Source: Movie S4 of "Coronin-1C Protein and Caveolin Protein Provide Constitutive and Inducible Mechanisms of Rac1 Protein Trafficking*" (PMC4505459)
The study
The authors use mouse embryonic fibroblasts (MEFs) to ask how coronin-1C and caveolin affect the location, fate and activation of Rac1, a regulator of membrane protrusion, and how this relates to cell migration on fibronectin and in fibrous matrix.

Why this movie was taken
It belongs to the migration experiments and was made so that cell boundaries and the rearmost attachment point could be seen. The MEFs stably express β1-integrin-GFP (shown in greyscale) and were spread for 4 h on matrix laid down by wild-type fibroblasts before filming. Left panel, "Ctrl": control siRNA. Right panel, "Cav1 KD": caveolin-1 knockdown. The supplied caption says RCC2-targeted oligo instead, but the panel label and the paper's text both say caveolin. One image every 10 min, 60 frames; the printed clock runs from 0 to 590 min. No scale bar; the objective for this movie is not stated.

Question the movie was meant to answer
How do the protrusions and rear attachments of control and caveolin-1 knockdown cells behave over time as the cells move in the matrix?

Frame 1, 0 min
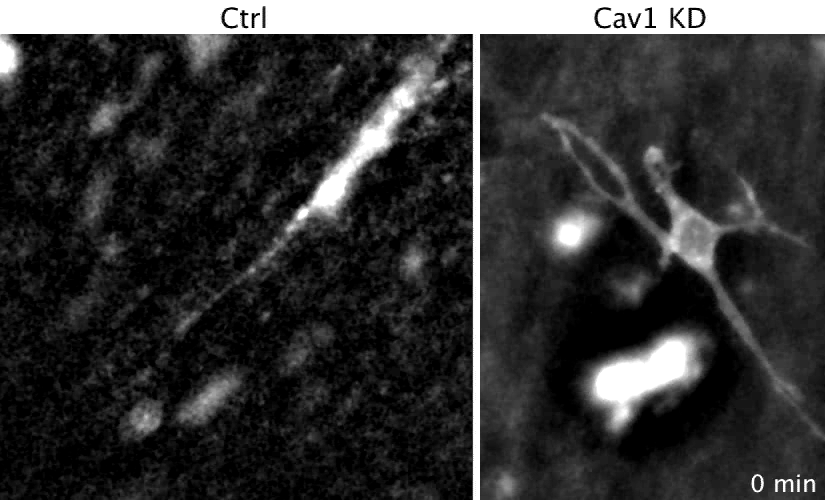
These fibroblasts crawl through a fibrous, fibronectin-rich matrix laid down by other fibroblasts, gripping it with integrins that link the fibres to actin inside the cell. In migrating fibroblasts generally, Rac1 at the membrane drives actin branching and pushes protrusions forward, while myosin contraction and adhesion disassembly free the rear. Persistent movement needs Rac1 confined to a leading end. Caveolin-1 is known from other work to help internalise membrane cargo, including Rac1, and to affect rear contractility, so the knockdown asks whether losing it changes where protrusions form and how the rear lets go. β1-integrin-GFP outlines the membrane and attachments; it does not report Rac1 activity.

After 4 h of spreading, both cells are already elongated and anchored. The control cell is strongly uniaxial: its thick body narrows into one long, thin process ending in a slightly brighter tip, probably an attachment, and possibly the rear, though only movement can show this. The caveolin-1 knockdown cell extends several arms from a compact body, one split and rejoined near its tip and another branched, suggesting protrusion at competing sites. The integrin signal surrounds a dimmer centre, probably the nucleus. One cell per condition at one time cannot establish a knockdown effect.

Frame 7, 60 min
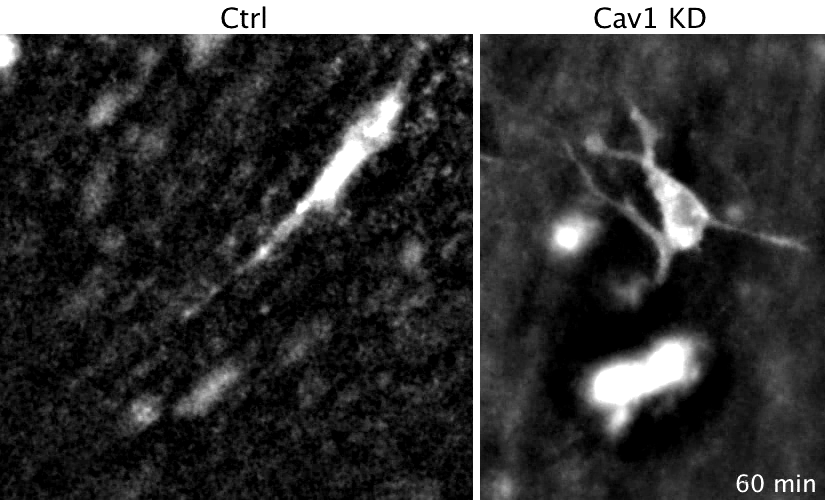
The caveolin-1 knockdown cell releases one of its longest attachments and keeps reworking the others. Its long arm holds to 10 min, then its end lets go and by 20 min has pulled back more than halfway; by 40 min the body has absorbed the arm. Such fast recoil suggests a contractile arm under tension whose adhesion failed, so rear release is possible in this cell. The bright β1-integrin-GFP patch left at its base probably reflects folded membrane and gathered receptor rather than new adhesion. The body shifts by up to a third of its length away from the lost arm, as expected if the remaining arms were pulling against it.

Protrusion does not settle at one end opposite the release. The side arm fans out at 10–20 min, then thins to a spike, while the upper arm lengthens and sends out a side branch, and a short basal process persists. Rac1 activity may be shifting between sites, but it is not measured here.

The control cell stays uniaxial but shortens from its broad end. That end reaches the edge of view at 0 min, pulls back mostly within 30 min and tapers, leaving a brighter clump at its new limit, probably by myosin contraction after attachments gave way. The base of its thin process thickens while that tip retreats only slightly. With both ends drawing in, the broad one much more, which end leads remains unclear, although the broad end is behaving more like a rear.

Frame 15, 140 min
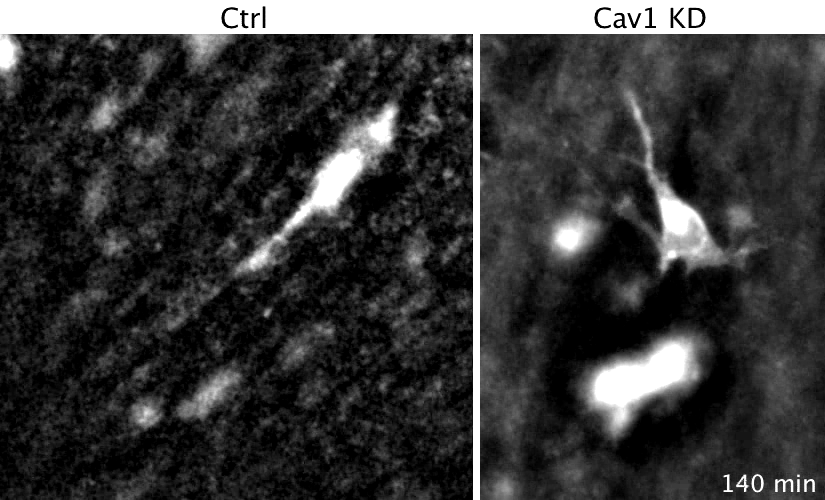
The caveolin-1 knockdown cell swaps one protrusion for another on nearly the same side, while its body barely travels. Its side arm still reaches out at 70 min, but by 80 min it has collapsed to a faint thread that persists afterwards, perhaps a retraction fibre. The body becomes narrower and brighter in the same 10 min, consistent with recoil after an adhesion fails. A bright corner left on that side then spreads into a ragged, broad protrusion by 100 min and grows branched tips by 130 min, probably through renewed actin assembly.

Older arms lose ground unevenly: the upper arm holds, its side branch thins away, and the basal process reaches out until about 90 min before shortening. The opposite long arm brightens at its end around 100–110 min, then thins and mostly withdraws by 140 min. Release therefore works at several sites, without yet yielding clear net movement.

The control cell keeps its single axis. Its thin process thickens partway along, but a faint distal strand remains, so the end has probably not detached. Its body stays almost in place and its broad end has stopped pulling back, leaving its leading end unresolved.

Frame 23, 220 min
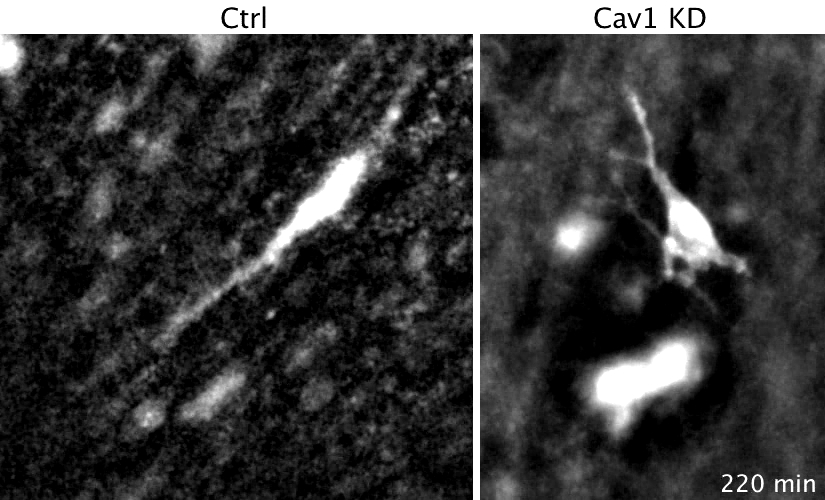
The control cell now appears to commit to one direction: its mass moves into the long process, and the opposite end behaves as the rear. The process's faint distal strand strengthens from 150 min, widens modestly near its end at 170 min and becomes a continuous, thicker arm. The broad end tapers, then empties abruptly between 190 and 210 min, leaving a thin tail with a bright bead near its former tip. That bead is probably a persisting attachment or trapped membrane, so the rear has contracted without fully letting go. My earlier suggestion that the long process might be the rear now looks wrong.

The caveolin-1 knockdown cell keeps exchanging protrusions around a nearly stationary body. The side protrusion peaks at 150 min, then shortens to a stub, while the upper arm's side branch regrows by 170–180 min and thins again. Small basal extensions come and go, and the opposite arm shrinks to a thread. Protrusion and retraction therefore continue without a shared axis, consistent with poorly confined Rac1 activity, though that is not measured here.

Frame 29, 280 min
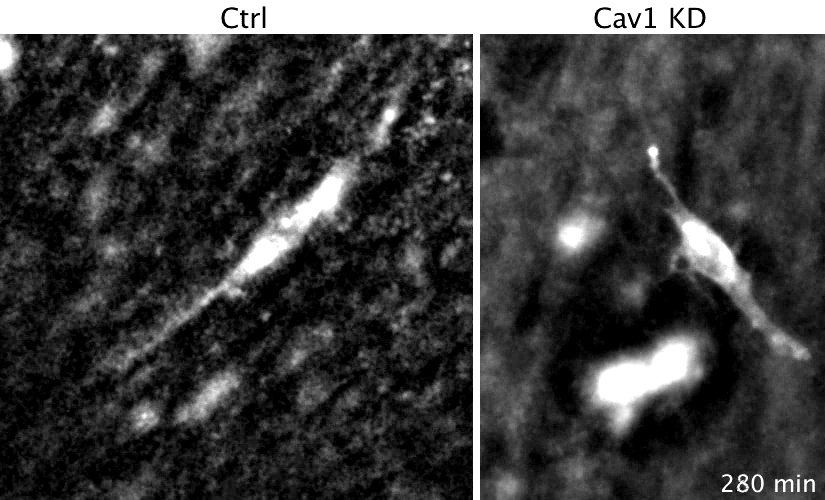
The caveolin-1 knockdown cell gathers its protrusions into a single main axis. The stub of its side protrusion fans out at 230 min, turns away from the upper arm by 240 min, and lengthens into a thick arm by 260 min, probably by actin assembly guided along matrix fibres. The body narrows and moves about a third of its length into it. The upper arm holds until about 270 min, then shortens sharply by 280 min with a bright bulb at its tip, consistent with an attachment failing under tension and membrane gathering as it recoils. The thin side threads fade, and a spike on the far flank appears only briefly. Rear release can therefore work without normal caveolin-1 levels, though whether this direction lasts is open.

The control cell keeps its chosen direction: its leading process extends and the body flows into it, so a second bright mass emerges ahead of a bright patch that does not move. The bead behind also stays almost fixed and its thin link to the body weakens. That fits a persistent rear attachment, although trapped membrane remains possible.

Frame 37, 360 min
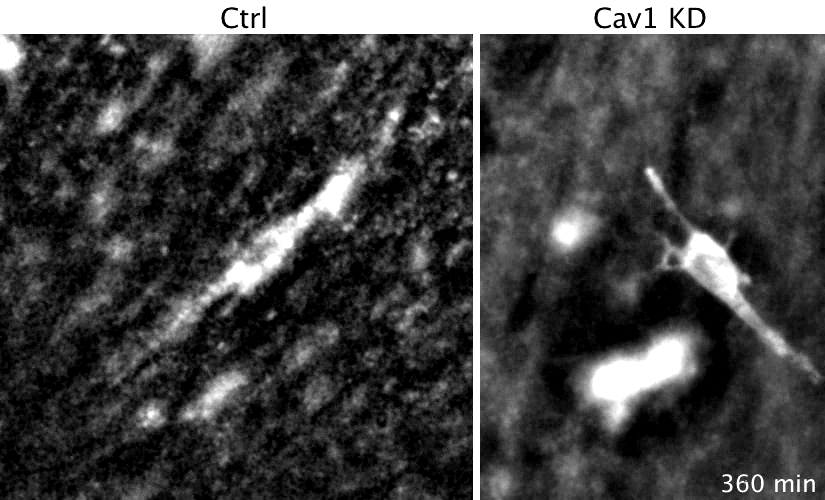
The caveolin-1 knockdown cell holds its axis for another 80 minutes but turns little of it into travel, probably because both ends keep gripping the matrix. Its leading arm has pulled back slightly by 290 min and stays blunt to 310 min, sharpens into a spike at 320 min, then lengthens into a thin process that reaches the edge of view by 340 min, so its tip can no longer be followed. The body follows only slightly. The upper arm alternates between a thicker process and a bulb-tipped one before shortening modestly, so the sharp recoil at 280 min did not complete rear release.

Off-axis protrusion persists: a second slender process runs alongside the upper arm at 330 min, then collapses to a beaded thread by 350 min, and flank spikes come and go. Rac1 activity may still be reaching the rear and sides, but it is not measured.

The control cell thickens its leading process as the body stretches into it, with little tip advance. A dimmer centre, probably the nucleus, now lies in the forward mass, so the main body has moved ahead of the fixed bright patch behind it. The bead beyond that patch stays in place, as a stable attachment or a deposited remnant would.

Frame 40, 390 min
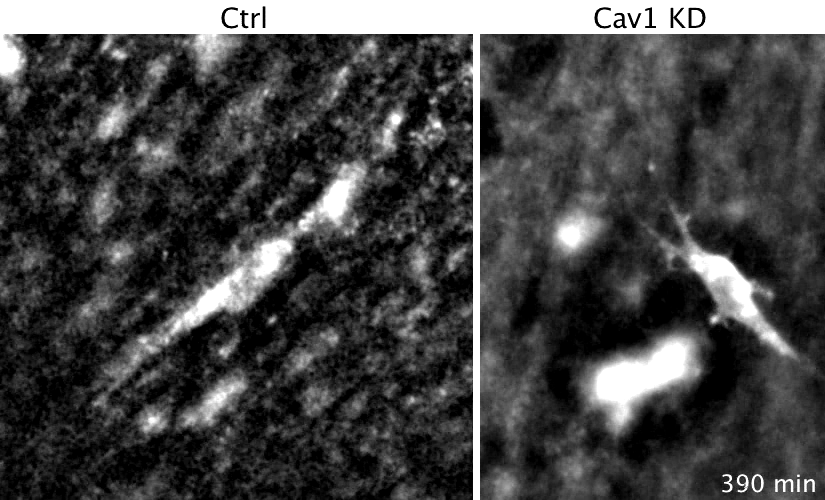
The caveolin-1 knockdown cell empties its upper arm within 10 minutes, then starts protruding again from the same end. By 370 min the arm has become a faint thread with a dot at its former tip and a bright knob at its base, consistent with contraction pulling membrane in while a small attachment and retraction fibre stay on the matrix. The body moves modestly toward the leading arm, so this release, unlike the 280 min recoil, yields some travel.

The direction weakens again. The thread's base thickens by 380 min and becomes a short, forked process by 390 min, the leading arm pulls back, and small protrusions grow on both flanks. Actin assembly probably resumes at the rear and sides, as poorly confined Rac1 would allow, though Rac1 is not measured.

The control cell moves more of its mass forward as its leading tip advances slightly. The neck between the body and the swelling behind it thins, so the cell is either stretching a rear that still grips or drawing away from something it had been lying over. The swelling has kept the same place and edge since 0 min, when it looked like the front of the body, and integrin signal alone cannot tell an anchored part of the cell from a separate fluorescent object. The bead beyond it remains fixed.

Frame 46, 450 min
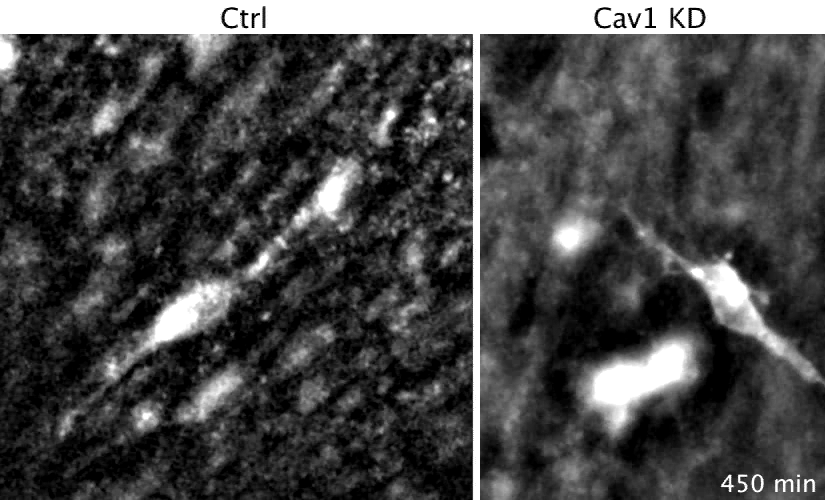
The control cell turns polarity into travel, pulling its body forward along an established axis and drawing out a long tether behind it. The body gathers into a compact mass by 410 min, and the leading process advances at its tip over the hour. A flank bump at 400 min does not develop. The swelling and the bead beyond it barely move, while the neck becomes a thin, beaded strand. If the swelling is part of the cell, forward traction is outpacing rear release, probably because integrin attachments still hold; if it is separate, the strand is simply a trailing tail.

The caveolin-1 knockdown cell stretches between two ends. Its leading arm regrows by 400 min and again reaches the edge of view, where its tip cannot be followed. One rear prong regrows to the old attachment dot, perhaps along the retraction fibre, brightens at its tip by 420 min, then collapses by 440 min. Its neighbour thickens into a long rear process by 450 min. The body shifts only slightly, suggesting that renewed rear protrusion, and probably adhesion, offsets earlier releases.

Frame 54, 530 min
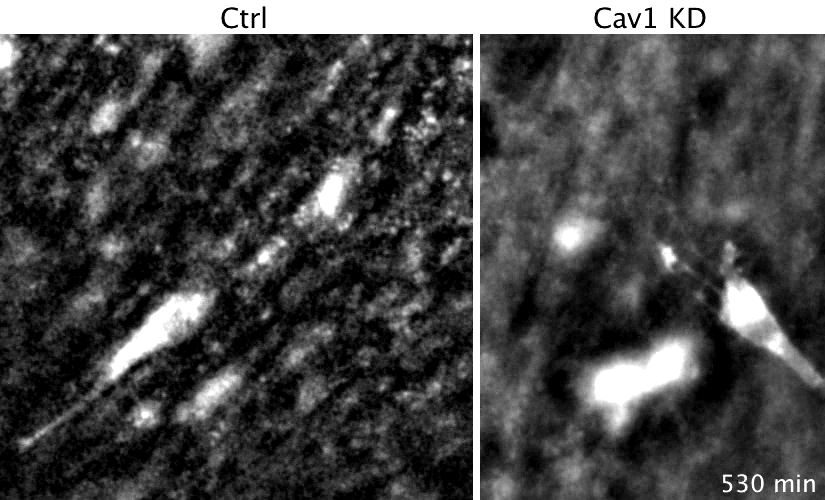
The control cell loses its tether while its body keeps moving up into the leading process. The leading tip pushes out by about 470 min and then advances little, and the thick body extends toward it. The rear neck, still continuous at 480 min, thins by 490–500 min and can no longer be followed from 510 min, where the body ends bluntly. The rear of the body creeps on without a jump, so the strand probably thinned until it parted, or dropped below detection, rather than snapping under high tension. The swelling and bead stay behind at unchanged brightness. Migrating cells are known to leave integrin-bearing membrane when retraction fibres break (PMC5674152), but the swelling may also be a separate object. The bead may now be a remnant rather than a working rear attachment.

The caveolin-1 knockdown cell also loses its long rear process. It thins but holds until 510 min, then breaks into beads by 520 min. Its remnant gathers into a bright knot well short of the old tip by 530 min, probably recoiled membrane, still on faint threads. The body shifts modestly forward, yet a new protrusion beside the rear, clear by 490 min, persists. Rear release therefore still does not silence rear protrusion.

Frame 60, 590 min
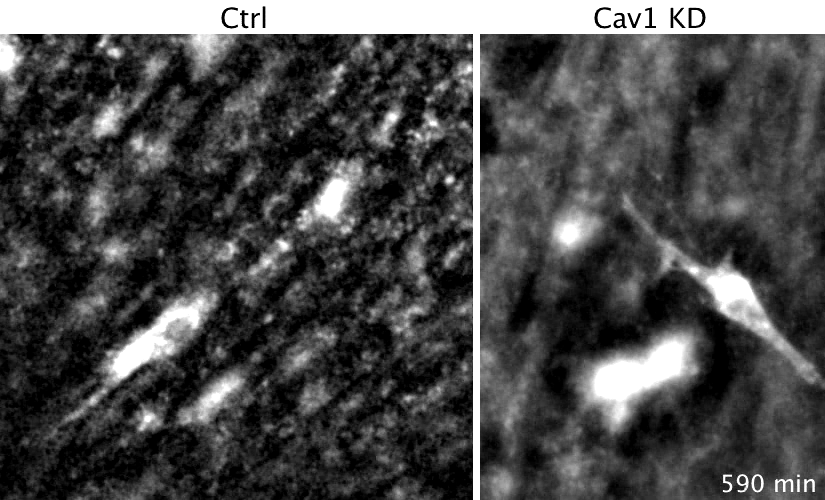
The caveolin-1 knockdown cell turns its failed rear back into a major protrusion, almost reversing the last release. The thread to the recoiled knot thickens from 540 min, becomes an arm reaching the knot's site by 560 min, then extends well beyond it by 580–590 min, with a short spur along its side. Probably actin assembly refills the retraction fibre and follows the same matrix track. The body thins and shifts slightly back toward this arm, while the competing rear protrusion shrinks to a spike and the leading arm holds, leaving the cell stretched between two ends.

The control cell pauses. Its leading tip pulls back, regrows by 560 min and ends fainter and slightly withdrawn, while the body stays put. Losing the tether therefore gave no lasting forward surge. Both the swelling and the bead stay in place without fading, as firmly held membrane or objects independent of the cell would.

Overall, the control cell keeps one axis while the knockdown cell repeatedly re-protrudes at released sites. This fits poorly confined Rac1, but rests on one cell each without Rac1 measurement.

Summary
Fibroblasts crawl through fibrous matrix by extending actin-driven protrusions, gripping fibres through integrins, and contracting to free the rear. In migrating fibroblasts generally, confining Rac1 activity to one end keeps these steps aligned. The control cell keeps one axis throughout. Its broad end pulls back from the edge of view mostly within 30 min, then both ends hold until about 140 min. It commits by 190–210 min as its mass enters the long process and the broad end empties. The body then travels about two body lengths, leaving a bead and a swelling behind and drawing out a beaded tether by 450 min that can no longer be followed from 510 min. The cell then pauses.

The caveolin-1 knockdown cell starts with several arms and releases one by 20–40 min. Side protrusions replace one another until about 220 min. It narrows to one main axis from 260 min, but both ends keep growing and shrinking. Its rear arm empties at 370 min, regrows to its old attachment and collapses by 440 min. A neighbouring rear process then lengthens by 450 min, collapses at 520–530 min, and regrows by 590 min. The body first shifts away from the released arm until about 100 min, reverses and drifts a little over one body length by 540 min, then begins to shift back.

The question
The movie answers this partly. The control cell protrudes mainly at one end and trails a tether before apparently separating (190–210, 450, 510 min). The knockdown cell protrudes from several sites, then from both ends of one axis. Its attachments do fail and recoil (20–40, 80, 280, 370, 520–530 min), so it can release them, but released sites protrude again (390, 540–590 min), offsetting travel. This suggests unstable polarity rather than simply failed detachment. It matches work on RCC2-depleted fibroblasts, which shunt back and forth when a different protrusion becomes dominant rather than through a tail-retraction defect (PMC4179493). In the authors' companion movie, most tracked control cells keep one direction while several caveolin-1 knockdown cells double back, though one control also reverses. Here, one cell per condition, no scale bar and a leading tip at the edge of view prevent a general or quantitative conclusion. Rac1 activity and its location are not shown.

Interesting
First, the knockdown cell twice regrows an arm toward or beyond a former rear attachment (390–420 and 540–590 min). A retraction fibre or matrix track may guide it. I am fairly confident of the regrowth, less so of the cause. Label matrix and actin, sever the thread by laser, and see whether regrowth still follows that path.

Second, the control cell appears to leave a large, bright swelling behind, but this swelling sits in the same place from 0 to 590 min, with the body moving across it, and does not dim after the tether is lost. It could be firmly anchored, integrin-rich membrane, or a separate fragment or fluorescent object that the cell lay over. I am confident that it is stationary, not of what it is. Membrane and nuclear dyes with faster, three-dimensional imaging would distinguish these.

Third, the knockdown cell's rear releases do not stop later protrusion there. Tension loss might even permit local Rac1 activation; this is speculative. A Rac1 biosensor imaged during laser-cut release, in many control, knockdown and caveolin-1-rescued cells, would test it.

